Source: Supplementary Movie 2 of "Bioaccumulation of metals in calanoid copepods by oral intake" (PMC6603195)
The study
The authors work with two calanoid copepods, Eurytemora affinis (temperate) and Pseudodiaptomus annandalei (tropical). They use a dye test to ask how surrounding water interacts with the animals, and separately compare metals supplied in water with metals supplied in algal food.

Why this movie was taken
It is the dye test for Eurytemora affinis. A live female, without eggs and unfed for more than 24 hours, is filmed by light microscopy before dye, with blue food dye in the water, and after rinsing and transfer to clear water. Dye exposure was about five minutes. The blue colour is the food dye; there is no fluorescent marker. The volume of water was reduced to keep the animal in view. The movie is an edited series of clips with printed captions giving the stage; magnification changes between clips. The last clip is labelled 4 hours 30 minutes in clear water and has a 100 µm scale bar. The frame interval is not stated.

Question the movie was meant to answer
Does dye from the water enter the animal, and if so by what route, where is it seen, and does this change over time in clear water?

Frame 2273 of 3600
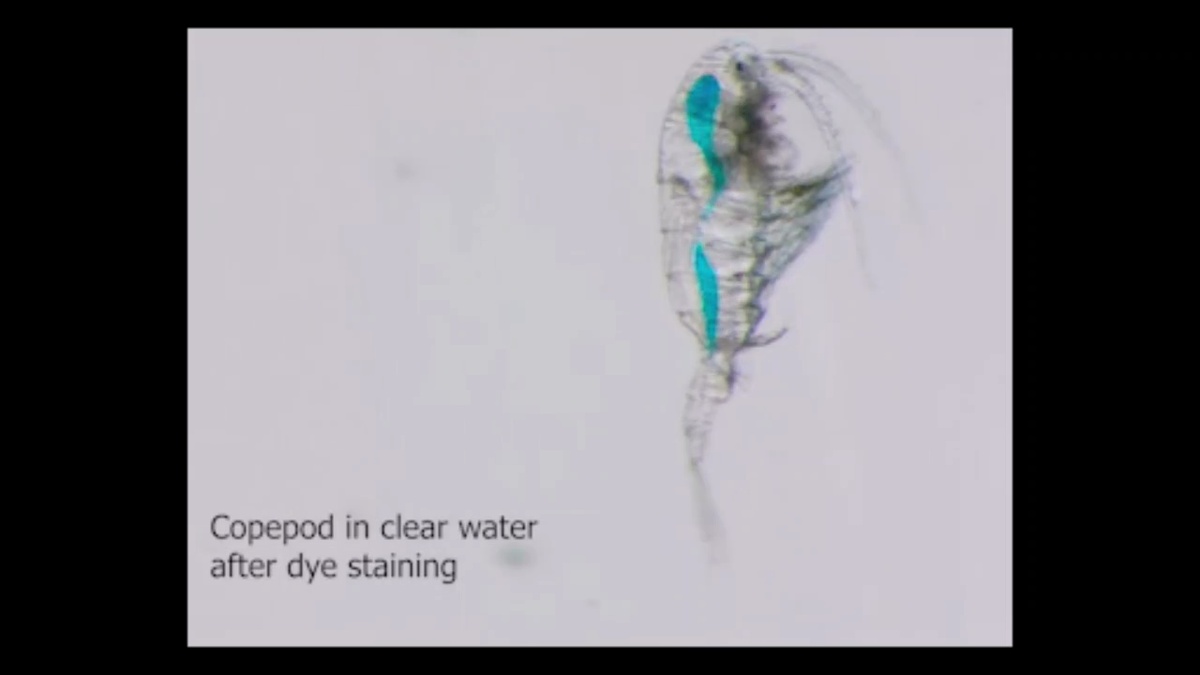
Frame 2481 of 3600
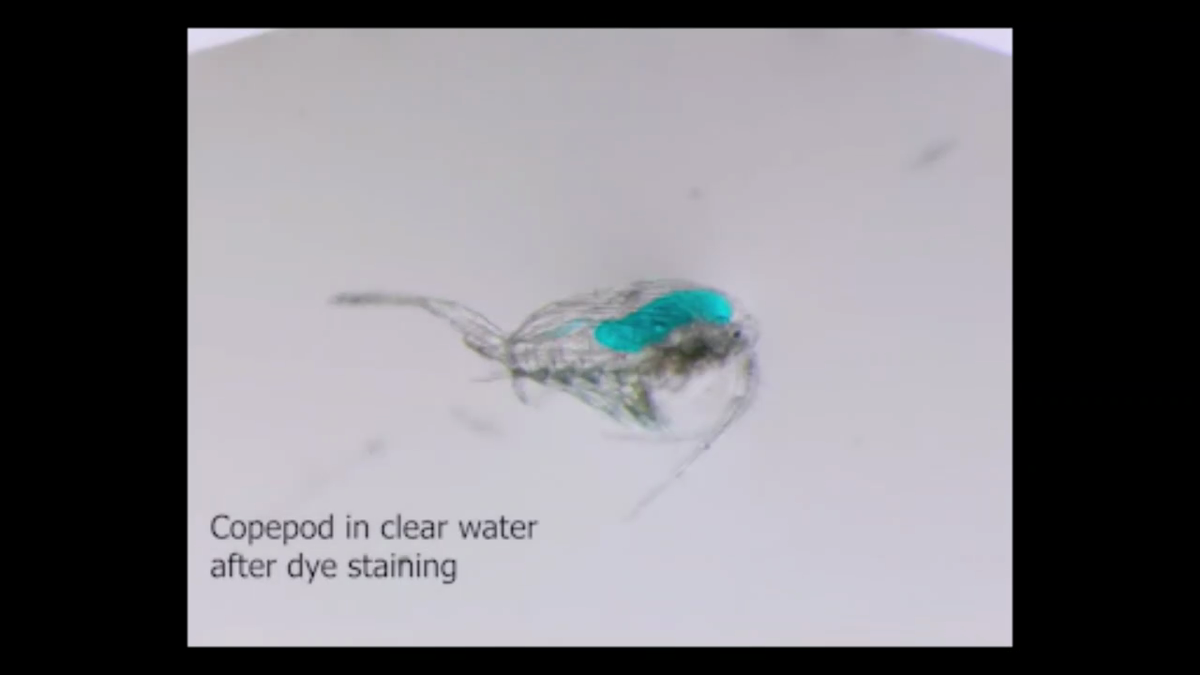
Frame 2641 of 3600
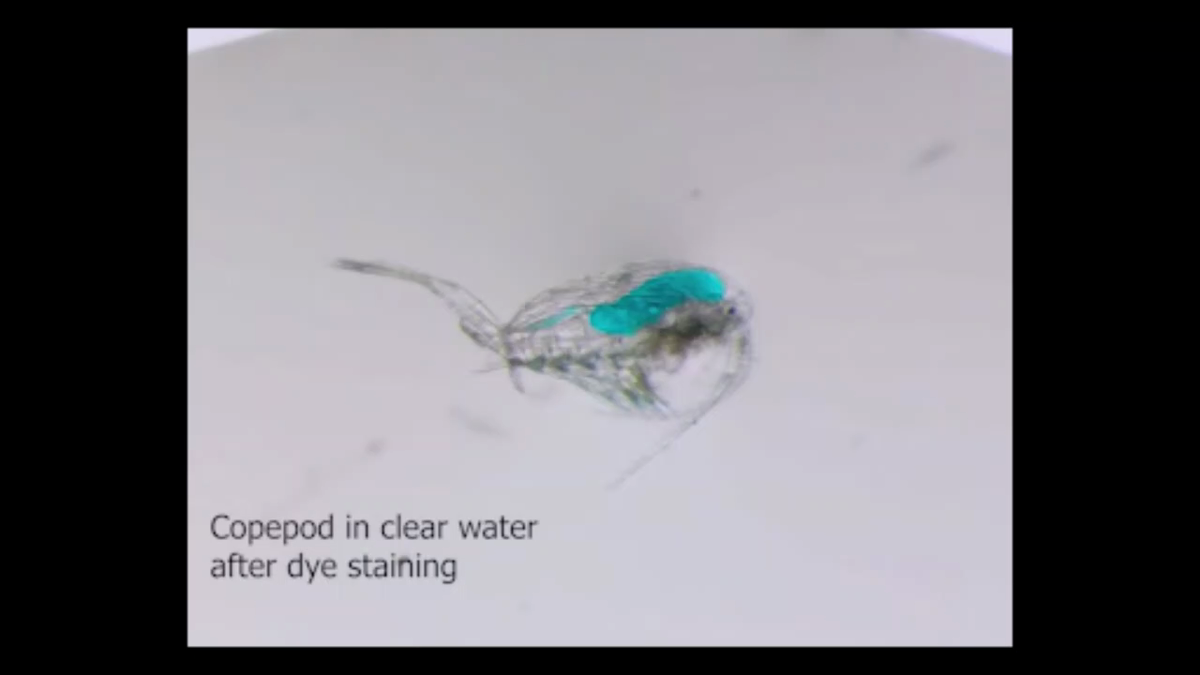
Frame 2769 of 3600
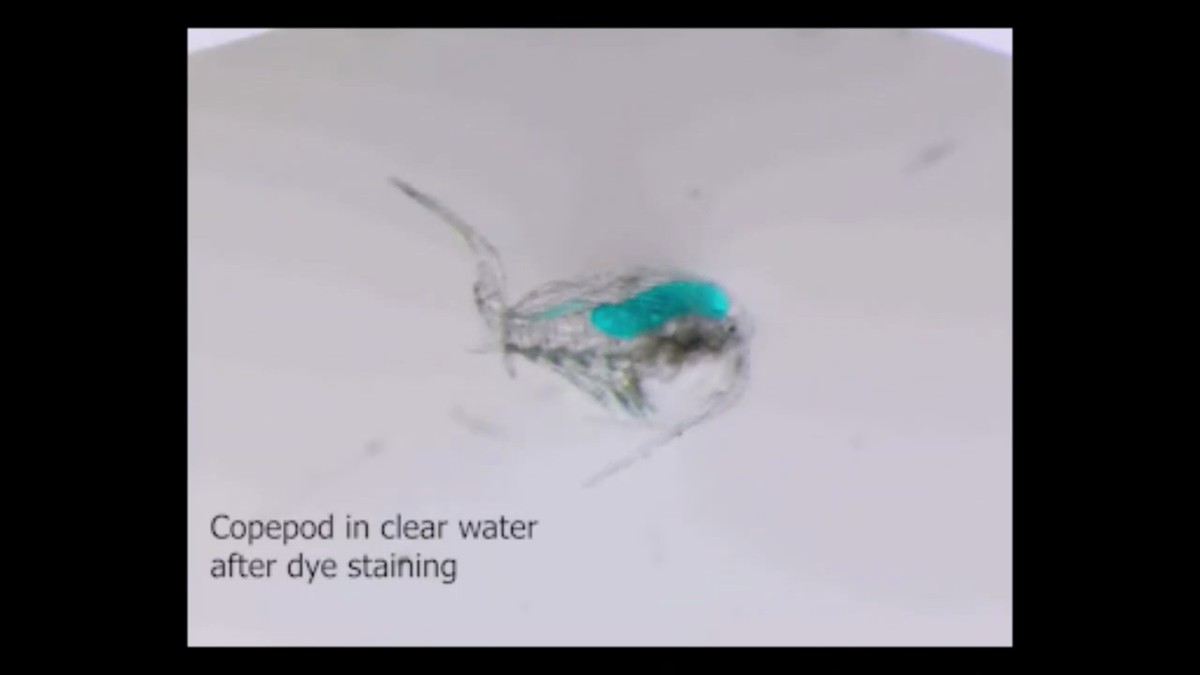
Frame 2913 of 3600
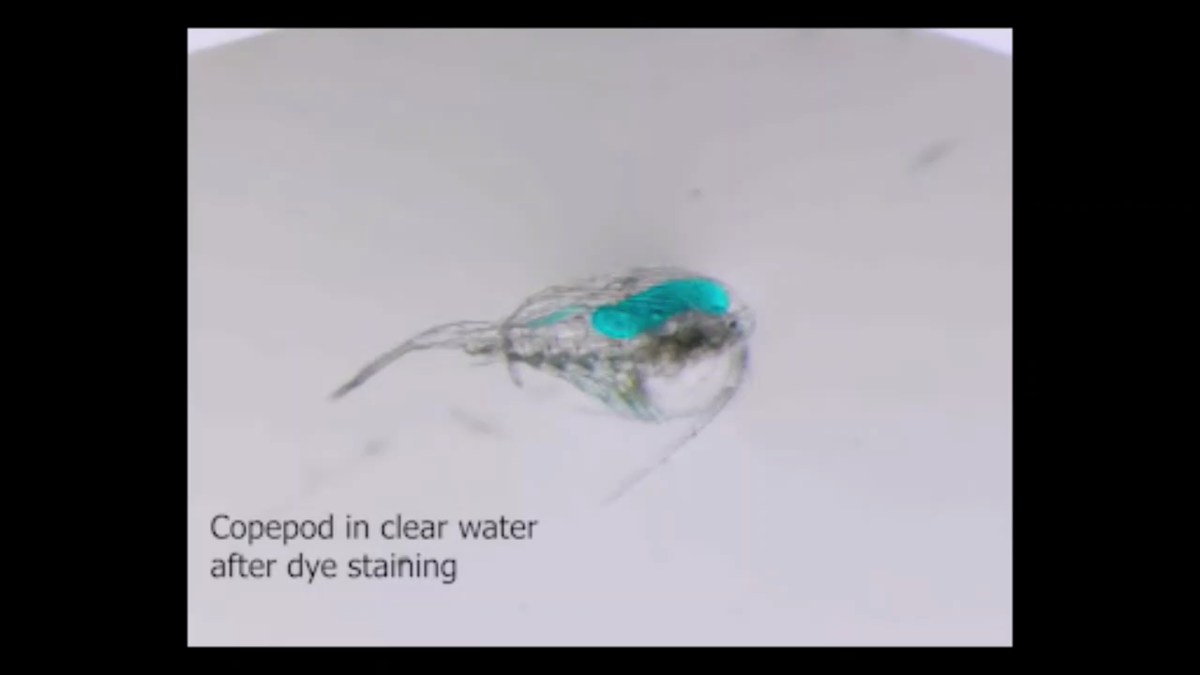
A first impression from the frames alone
The gut contents become wider and paler in clear water, so an unfed female appears to keep taking in water. Seen: across cuts the front column widens from about 0.11 to 0.16 to 0.22 of prosome length (notes 14 and 20). Its core absorbs less light, and by one hour the rear column is fuller too. Moving the same fluid around cannot make a column both wider and paler. Inference: fluid was added, most simply by drinking clear water, although secretion into the gut is possible. No food was present and no sustained feeding beat was seen, so drinking may be independent of feeding. That would give dissolved metals a food-free route to the gut lining. The stimulus is unknown. Evaporation in the reduced water volume could raise salinity and provoke drinking, which would make this a response to the setup.

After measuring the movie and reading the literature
Copepod gut swells and pales in clear water
In one unfed copepod moved from blue dye to clear water, the gut became wider and its contents paler, probably because it swallowed more water, but swallowing is not visible and the paper already reports this.

Tests that are missing come first. No second tracer, side-and-top view, closed-mouth control or salinity record exists in these files, so the route and cause of the swelling cannot be tested. No frame shows clear water entering, and 0 of 4 uncut clips with a swollen gut show clear growth. The growth lies between cuts of unknown duration.

What is seen is solid for one animal. Scaled to body length, the front gut column is wider in 5 of 5 later frames than in any of 8 earlier ones: 0.141-0.226 against 0.090-0.120, at all three thresholds tried. The dyed area rises from about 0.042 to 0.144 of squared body length. If the gut is round in section, volume rises five- to eight-fold. The core also becomes paler, whichever background is used: 0.60-0.71 to 0.27 against water, 0.37-0.49 to 0.03 against neighbouring tissue. The animal's dorsal outline stays at 0.240-0.270 of body length in 10 of 10 frames, so it was not noticeably rolled or squashed. Flattening of the gut alone remains possible.

I first argued that total dye stayed constant. That does not survive: the total doubles with one background and stays level or falls with the other. The argument for added fluid therefore rests on a wider tube with paler contents. Movement of dyed fluid from rear to front occurs but does not easily explain both. Swallowing is the simplest source, but secretion by the gut wall fits as well. The front tip, nearest the mouth, is palest in 4 of 5 later frames, yet the other end is nearly as pale and the tip is dark again at one hour. This is a weak cue for the mouth.

Repetition is limited. In the other species, one uncut clip shows paling with backward spread but no lasting widening. In the authors' one-hour still, 0 of 2 E. affinis look as wide and pale, judged by eye.

The source paper already reports the finding: more ambient water appeared to be taken in orally, "indicated by the increased size of the gut and lighter colour of the dye in the gut", citing both movies. It also says intake occurred without food and may not be only a feeding mechanism, and draws the metal link. All six figures were opened; none measures the gut. What is left as new is the measurement and its limits. Rising salinity from evaporation is speculation: only the culture salinity is stated. The finding is real for one animal, its mechanism untested, and it is already in print.

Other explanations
1. Secretion by the gut wall or front pouch: also gives a wider, paler column; not excluded. About 0.15.
2. Water through the anus: rear column is thin while the front widens in f2341-2911, which disfavours it. About 0.05.
3. Dyed fluid moved from rear to front, or mixed with undyed fluid already in the gut: forward transfer does occur around f2275-2341. It does not easily give 3-fold total dyed area with a widened tube, and mixing with hidden clear fluid is not excluded. About 0.08.
4. Rotation or flattening: outline constant in 10 of 10 frames, against body rotation or squashing; flattening of the gut alone inside the body cannot be tested from one view. About 0.07.
5. Exposure or background: changes the size of the paling, not its direction, and not the width. Rejected as sole cause.
6. Failing animal: almost motionless at 1 h; may alter evacuation but does not itself add fluid.
7. Different animal or clip order: outline and length agree; order rests on captions.

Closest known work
PMC6603195, the source paper (opened): same observation, same two cues, same reading. Left as new: only the measurements and their limits. It cites Fox on continuous swallowing of water by crustaceans; I did not open Fox.
PMC4780390, Eurytemora review (opened by keyword): places ion regulation in maxillary glands and swimming-leg organs; the passages returned do not mention gut drinking.
Seven literature searches, judged on titles and openings, gave no closer open paper.

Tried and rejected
- Conservation of total dye as proof of dilution: withdrawn, depends on background.
- Red channel for dye amount: near its floor, 8-bit 10-16 in most cores.
- Rate of swelling inside clips: none clear.
- Body flattening or rotation as whole cause: outline constant.
- Green-minus-blue density as a dye-only index: confounded by hue, not used.
- Mouth-end paling as proof of the route: downgraded, since it fails at f3361 and the other end is nearly as pale.
- Area growth in f1195-1489: partly caption cover, not used. First profile script gave no output, repeated in checks.

